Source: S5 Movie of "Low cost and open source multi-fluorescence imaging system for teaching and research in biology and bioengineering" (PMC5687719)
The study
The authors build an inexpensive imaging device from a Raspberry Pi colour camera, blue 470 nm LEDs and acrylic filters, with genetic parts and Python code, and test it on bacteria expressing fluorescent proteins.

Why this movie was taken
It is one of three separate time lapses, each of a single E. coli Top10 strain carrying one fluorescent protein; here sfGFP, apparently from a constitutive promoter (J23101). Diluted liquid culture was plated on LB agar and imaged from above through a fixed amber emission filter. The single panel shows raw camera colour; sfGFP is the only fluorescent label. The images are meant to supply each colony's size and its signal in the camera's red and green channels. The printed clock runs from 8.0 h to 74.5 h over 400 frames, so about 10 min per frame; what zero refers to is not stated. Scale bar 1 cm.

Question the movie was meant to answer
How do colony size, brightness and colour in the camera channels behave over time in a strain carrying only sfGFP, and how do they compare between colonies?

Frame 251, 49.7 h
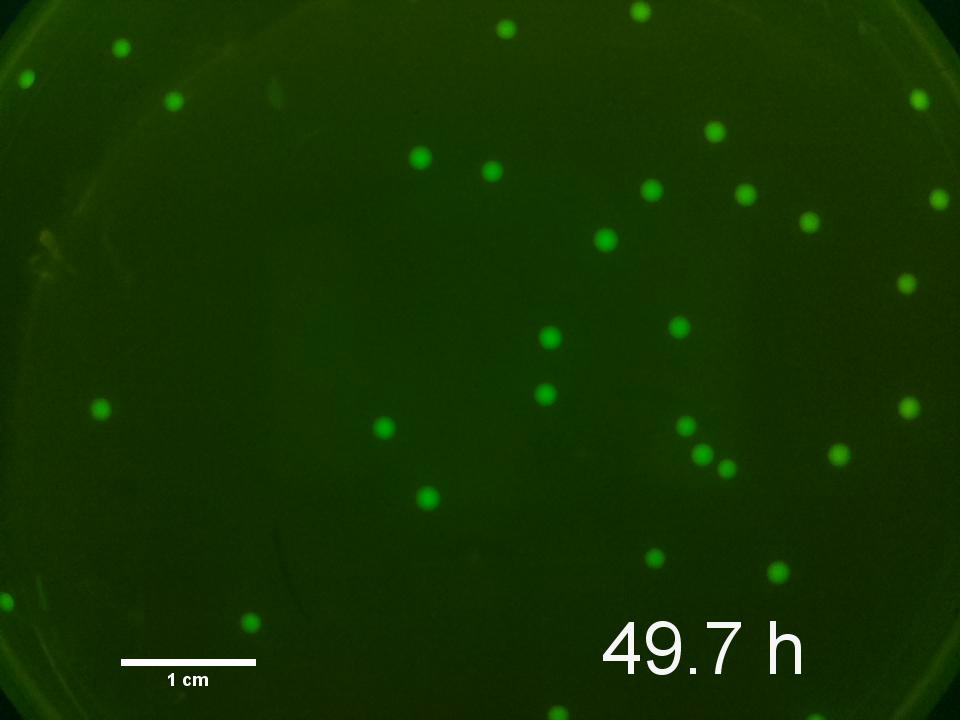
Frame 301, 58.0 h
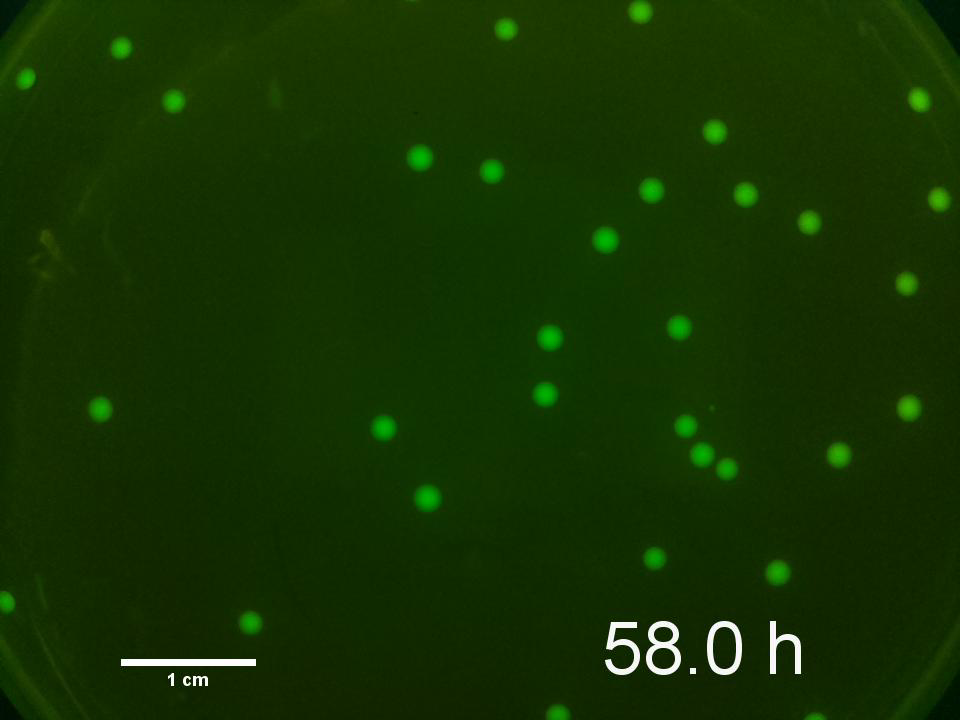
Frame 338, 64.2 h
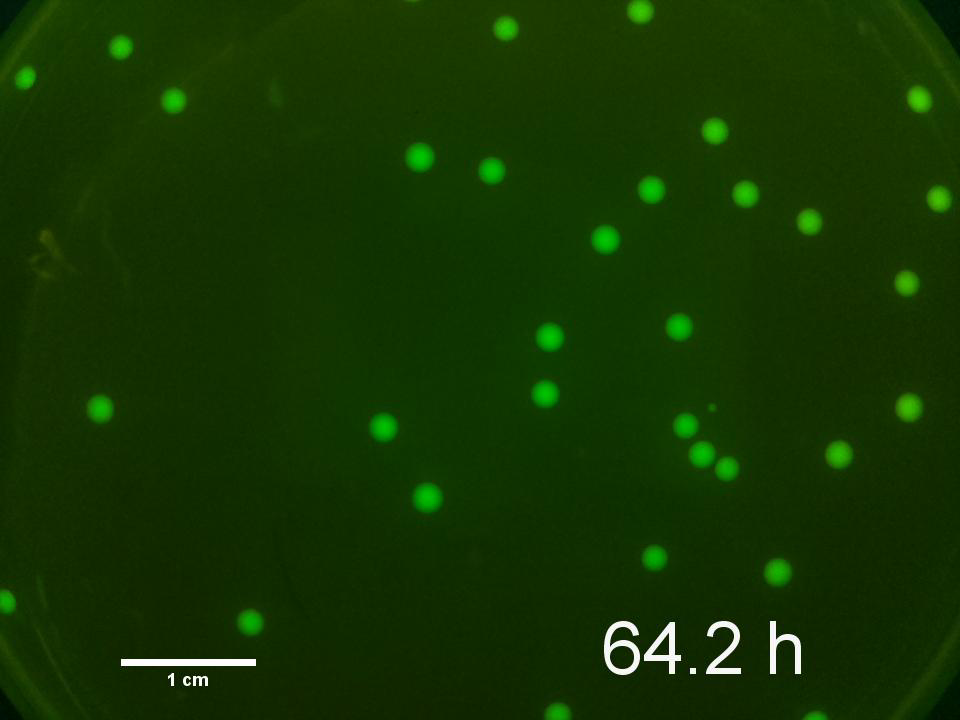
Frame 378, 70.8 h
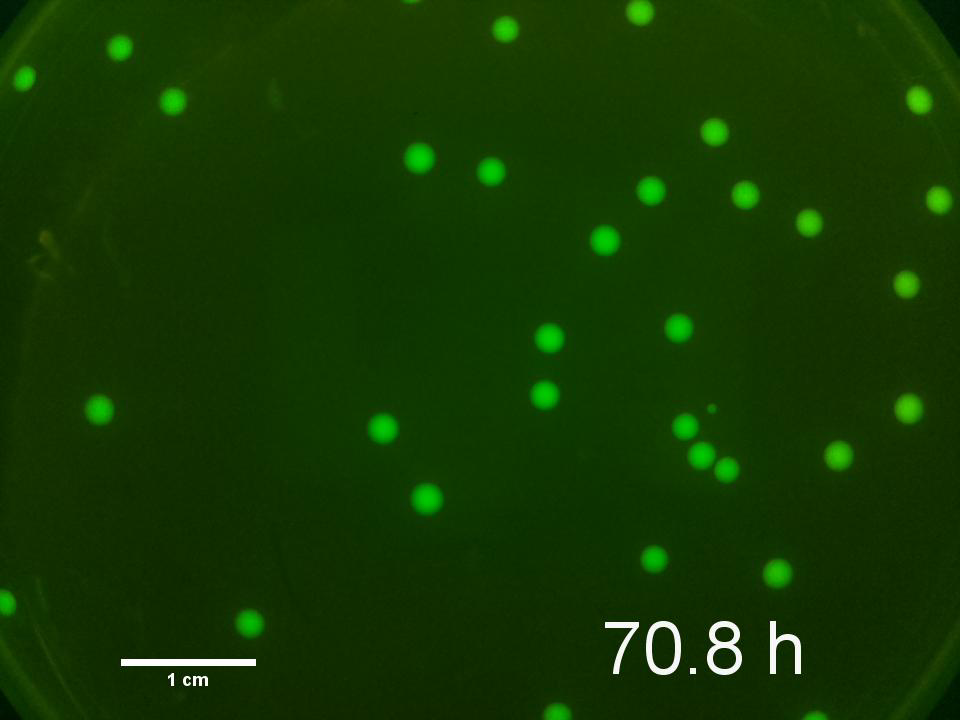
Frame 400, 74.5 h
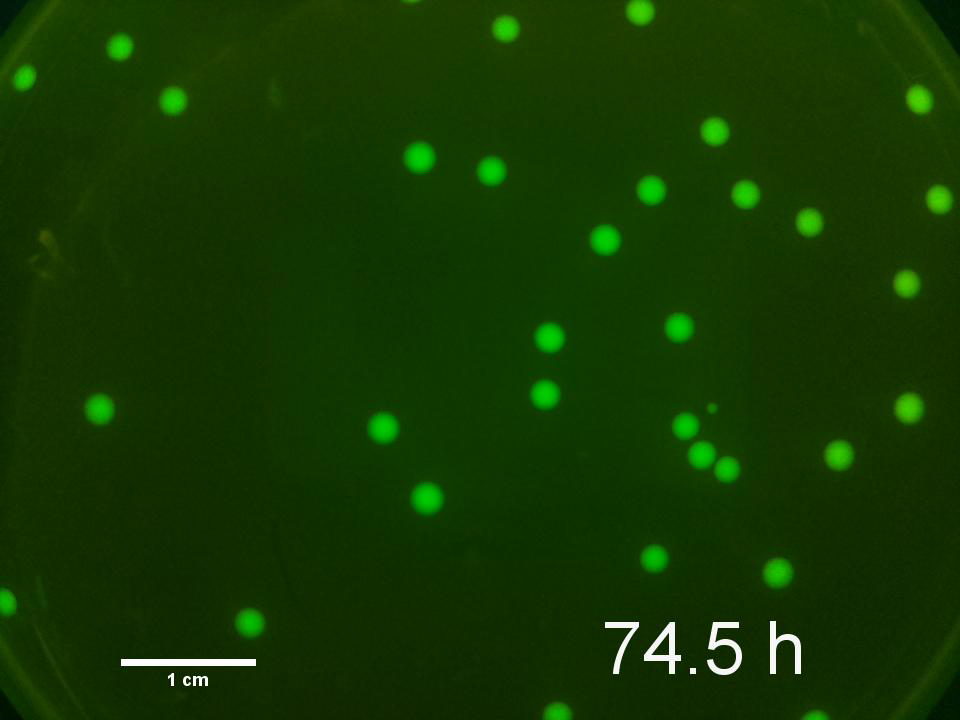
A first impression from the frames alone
A new fluorescent colony emerges about 30 h after nearly all the others. Nearly all colonies exceed the agar by about 12.5-18 h, yet this spot first rises above background near 49 h, is plain by 54 h, then stays fixed while brightening and widening. That behaviour fits a growing sfGFP-expressing clone rather than inert debris. Its source is unknown: a founder with extreme lag, a damaged cell that recovered, a cell displaced from the trio by condensate, or a slow-growing variant present from the start. With constitutive expression, a slow variant would be expected to show a long shallow rise instead of a late appearance. One case cannot separate these.

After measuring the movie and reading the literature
One bacterial colony appeared 35 hours late
On a plate where 19 measured glowing E. coli colonies became visible 12 to 18 hours in, one more became visible only at about 49 hours, then brightened at a broadly ordinary pace while staying small; a sister plate shows one similar straggler, and why they were late was not tested.

One colony of the 20 measured on the sfGFP plate appears very late. It lies 32 px, about 2.3 mm, from a member of a close trio. Its green signal passes a fixed threshold at 49.3 h; the 19 others pass it between 12.0 and 17.8 h. Averaged, registered frames show nothing detectable through frame 220, then a faint signal from roughly 43-46 h. The spot stays put, widens and brightens for 25 h, and its colour matches sfGFP neighbours at equal brightness. That much is seen, and it fits a growing sfGFP colony rather than debris or a reflection.

Why it is late is untested. The founder cell is far below the camera's resolution and the colony was not restreaked. Through most of its rise, from 5 to 40 counts, it takes 12.2 h, inside the 10.2-14.3 h of the others. This favours a founder that started late and then grew ordinarily. Some measurements go the other way. The first step, 3 to 5 counts, took 3.2 h against 1.0-1.8 h; the whole climb to 57 counts took 24.0 h against 17.8-21.3 h; and at that brightness it covers 64 px against 99-131 px. Agar drained by neighbours could slow it and keep it small, by inference, but a slow or poorly spreading variant remains possible.

Late seeding from an older colony also remains possible. Proximity is weak evidence: 12-13% of positions are this close to a colony, although only about 1% are as crowded (after the fact). A dark curved mark on the plate ends near the site; its role is unknown.

The event recurs in one of four other movies. On the CyOFP plate one of 41 detected objects emerges at 39.8 h against a median of 18.1 h, with a normal rise. The mBeRFP plate has none of 51, and two mixed plates have mild tails only. Two stragglers on three single-strain plates do not give a rate.

In the source paper the colony is visible in Fig 6A but unlabelled, so the detector seems to have skipped it. The text read does not discuss lag or late colonies. Late colonies are an accepted readout of long lag, with competition limiting size (ColTapp), and delayed regrowth of E. coli from stationary phase is well described. What is left is one more instance of a known kind, with a long delay and an untested cause.

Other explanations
1. Cell displaced from an older colony and seeded late: about 0.2. For: 32 px from a trio member; only about 1% of plate positions have a third neighbour as close (one case, after the fact). S4 shows condensate-like smears. Against: 12-13% of positions lie this close to some colony; no smear or step was seen in the averaged images, though no dedicated condensate test was run; the S6 straggler's 28 px spacing is ordinary for that plate.
2. Slow-growing variant present from the start: about 0.15. For: slow first and last stages and small size. Against: 5-to-40 time is normal and nothing is detected through frame 220; a variant that was slow only while microscopic is not excluded.
3. Local delay at a mark on the agar or lid: about 0.04. A dark curved mark, present from frames 61-100, ends near the site. Its nature was not tested.
4. Contaminant: about 0.03. Against: colour as sfGFP colonies. A plasmid-free satellite should not glow.
5. Particle, reflection or compression: about 0.03. Against: fixed position and 25 h of gradual growth; visible in the authors' own still. Compression blocks surround the trio and could contribute to the faint signal before 49 h.

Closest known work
Nearest opened: PMC7528005 (ColTapp; passages read). Colony appearance time as proxy for single-cell lag; long tails of late small colonies; neighbours limit final size. Same readout and logic; differs in S. aureus, blood agar and many plates. Left as new: only another instance, in sfGFP E. coli, with an unusually long delay.
- PMC8858994 (passages read): E. coli delayed-regrowth class after stationary phase; cites a power-law lag tail from 1 h to more than 15 h (Simsek and Kim 2019, not opened). Same kind of event in single cells.
- PMC4822139 (passages read): heterogeneous growth resumption in isogenic E. coli with fluorescent reporters, in defined media.
- PMC9123444 (Scan4CFU; passages read): wild-type E. coli colonies nearly all emerge 5-8 h after plating at 37 C in 20 h runs.
- PMC4869592 (abstract only): late colonies as a persister readout in M. tuberculosis.
- ScanLag (cited by the above, not opened).

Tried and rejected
- Constant sub-threshold particle: nothing found in frames 61-220.
- Uniformly slow riser: 5-to-40 time is normal, but slow first and last stages keep a variant possible.
- Clustering as proof of displacement: 12-13% nearest-neighbour chance; the 1% third-neighbour figure is one post-hoc case.
- Automatic detection across movies failed once on memory and was rerun. Some hits were text, rim or merged colonies; (174,98) in S5 at 24 h is a detection artefact, since direct contrast gives 15.7 h.
- Searches for secondary colonies next to older ones, for the power-law lag paper and for late-colony tails returned nothing closer.

